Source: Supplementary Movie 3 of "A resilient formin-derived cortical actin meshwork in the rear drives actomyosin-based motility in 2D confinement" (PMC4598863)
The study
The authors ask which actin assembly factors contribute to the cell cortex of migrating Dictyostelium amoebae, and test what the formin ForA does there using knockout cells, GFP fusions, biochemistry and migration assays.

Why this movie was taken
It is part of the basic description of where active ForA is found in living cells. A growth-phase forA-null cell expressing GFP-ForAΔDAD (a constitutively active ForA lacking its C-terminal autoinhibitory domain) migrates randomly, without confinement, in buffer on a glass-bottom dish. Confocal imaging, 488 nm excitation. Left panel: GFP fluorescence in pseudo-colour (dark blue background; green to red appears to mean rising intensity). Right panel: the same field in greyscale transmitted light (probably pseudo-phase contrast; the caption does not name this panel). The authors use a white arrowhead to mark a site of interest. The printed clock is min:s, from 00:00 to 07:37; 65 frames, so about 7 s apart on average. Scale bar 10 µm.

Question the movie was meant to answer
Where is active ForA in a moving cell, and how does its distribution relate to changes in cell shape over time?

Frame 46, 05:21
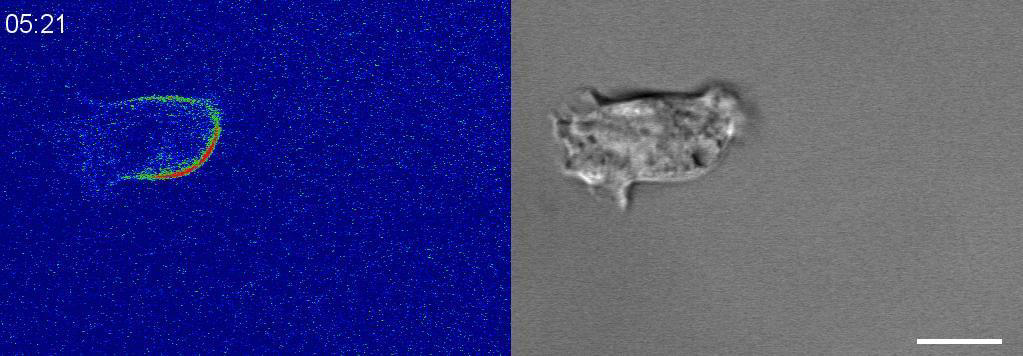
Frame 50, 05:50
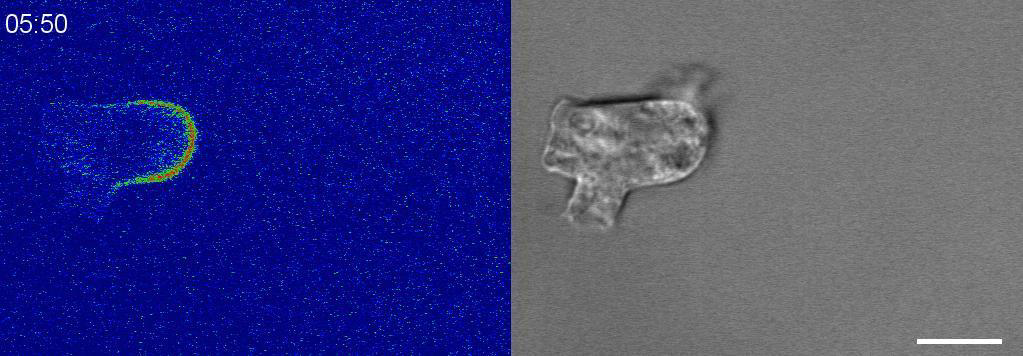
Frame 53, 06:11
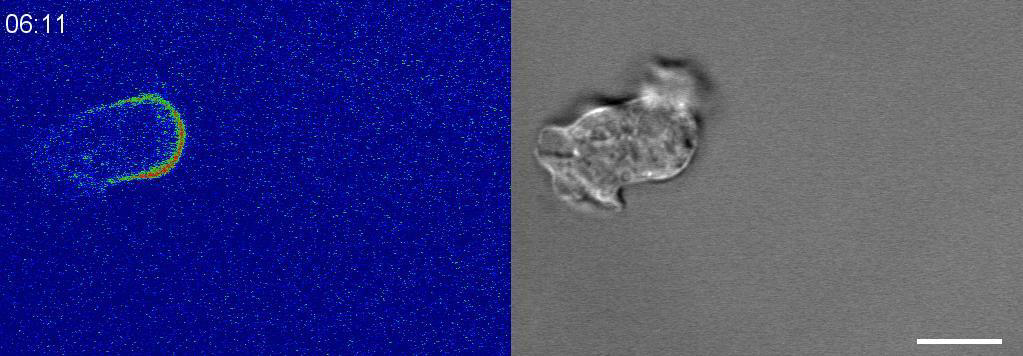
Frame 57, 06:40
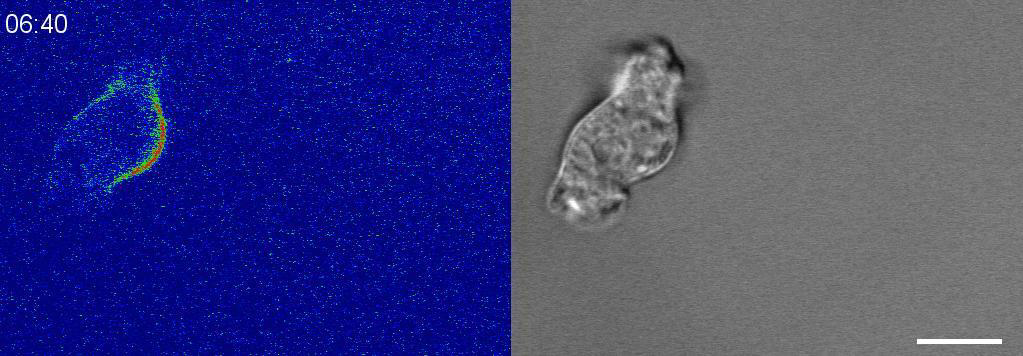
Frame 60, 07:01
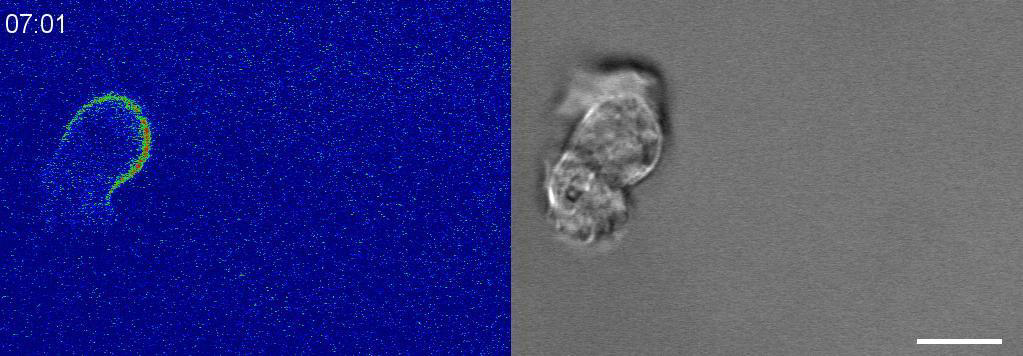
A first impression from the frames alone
The lower ForA boundary stays almost fixed relative to the substrate while the cell pivots around it. Seen: from 05:21 to 07:23 the lower arm of GFP-ForAΔDAD ends at nearly the same place in the field. By eye on the contact sheets it drifts about 3 µm or less, while the outer rear edge sweeps about 9 µm and the cell axis turns from sideways to nearly perpendicular. The arm end coincides with the notch at the pseudopod base, which survives pseudopod merging, loss of the old front and the second opening of the rear. Earlier notes describe the arm 'stopping at the base' but not that this point is nearly stationary. Inference: the ForA boundary may sit at an adhesive or mechanically pinned site that acts as a pivot, so the rear domain would be limited by substrate attachment as well as by front signals. Alternatively, the notch is only a geometric hinge, and ForA follows the sharp change in curvature.

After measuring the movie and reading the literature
Turning amoeba pivots around a nearly fixed notch
While one amoeba turns, a notch on the inside of the turn stays almost still on the glass with the edge of the rear marker ForA close to it, but ForA creeps 1-2 µm past it here and stays behind it in another turn, so whether the notch limits ForA is open.

ForA marks the rear cortex of migrating Dictyostelium. In the last two minutes of this movie the cell turns from leftward to downward travel. The first reader noticed that the lower end of the ForA crescent, at the base of the new side pseudopod, hardly moves on the glass.

What could not be shown comes first. Adhesion was not imaged, so no movie here can say what holds the notch. Stage drift cannot be checked after frame 48. And the test that separates a hinge from a barrier, whether ForA passes an inside-turn notch, is split: 1 event yes, 1 event no.

The observation itself holds for this one turn. From frame 46 to 63 the notch moves 1.4 µm and the ForA end 3.4-4.1 µm, while the centroid moves 7.4 µm and the rear edge 10.5 µm. In the earlier straight run the ForA end moves about 8 µm, with the cell. The outlines of the turn cross at one point to within 0.31 µm.

Is ForA limited there? At this notch, not strictly: its end moves from the notch to roughly 1-2 µm past it, and its signal at the fixed point rises from 75 to 283. On the lower flank in frames 10-27, ForA rises from 0.11 to 0.81 of its range at another fixed point. But across both movies fixed points are a mixed group: ForA rises through one third of its range in 1 of 4 (this movie) and 5 of 16 (Movie 4); most do not change class. In one Movie 4 turn, frames 117-133, the notch keeps low ForA for about two minutes, which fits a barrier or a curvature effect better than my reading.

I still favour an ordinary hinge, at about 0.6. A turning outline needs a point that neither advances nor retracts, and ForA is highest where the edge retracts. Fig. 1d and Supplementary Fig. 2c of the source paper plot that relation, and its Fig. 1c outlines of another turning cell visibly pivot. The relation is loose: in the straight run the ForA end lies on slowly retracting edge, and dim edge has a median speed near zero.

Substrate-fixed side features are known from Driscoll and colleagues, who found side curvature peaks stationary over enhanced surface contact. What is left as new is only the ForA edge lingering near such a point. ForA with IRM in many turns would decide whether notches delay it.

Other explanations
1) Attachment or mechanical pin that limits or delays the ForA domain, about 0.2. For: slowing during the turn; Movie 4 notch where ForA stays behind for about 2 min; surface contact at side curvature peaks is known. Against: at the queried notch ForA ends 1-2 µm beyond it and rises there. No adhesion image. 2) ForA follows concave curvature, about 0.15. For: within about 2.5 µm of the notch for 20 frames; Movie 4 notch with mean curvature -0.46 per µm keeps low ForA. Against: the arm end shifts while notch curvature stays about -0.5 per µm, and the arm ends on a nearly straight flank in Movie 3 frames 19-29. 3) Threshold, drift or tracking artefact, about 0.05. Against: three thresholds agree, notch visible in transmitted light, straight run moves. Drift unverified after frame 48.

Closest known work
Nearest: PMC3305346 (Driscoll 2012, opened in passages): side curvature peaks of Dictyostelium are stationary relative to the surface, lie over enhanced contact by IRM, and travel only in non-adherent cells. Same: substrate-fixed side shape features. Differs: developed or aca- cells, curvature peaks and not notches, no ForA. New here: only the ForA edge near such a point in one turn. PMC4598863 (source, opened): ForA against edge displacement; no fixed points. PMC8479871 (opened in passages): PIP3 waves pinned at the contact perimeter of actin-inhibited cells; a lead for curvature pinning. PMC7465517 (opened in passages): contractile cortex opposes pseudopods; no pivot found. PMC5705165 (abstract only): model of lamellipodial turning.

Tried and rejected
Speck-patch tracking for drift failed. Upper-arm tracking failed near the out-of-focus protrusion. Movie 4 arm-end trackers jumped to the wrong arm or were biased to stay put, with a failed straight-run control, so they are not counted. The notch tracker in frames 28-44 jumped between features; its 4.1 µm is not used. My first claim, that a fixed point does not stop ForA, was narrowed after the node count.

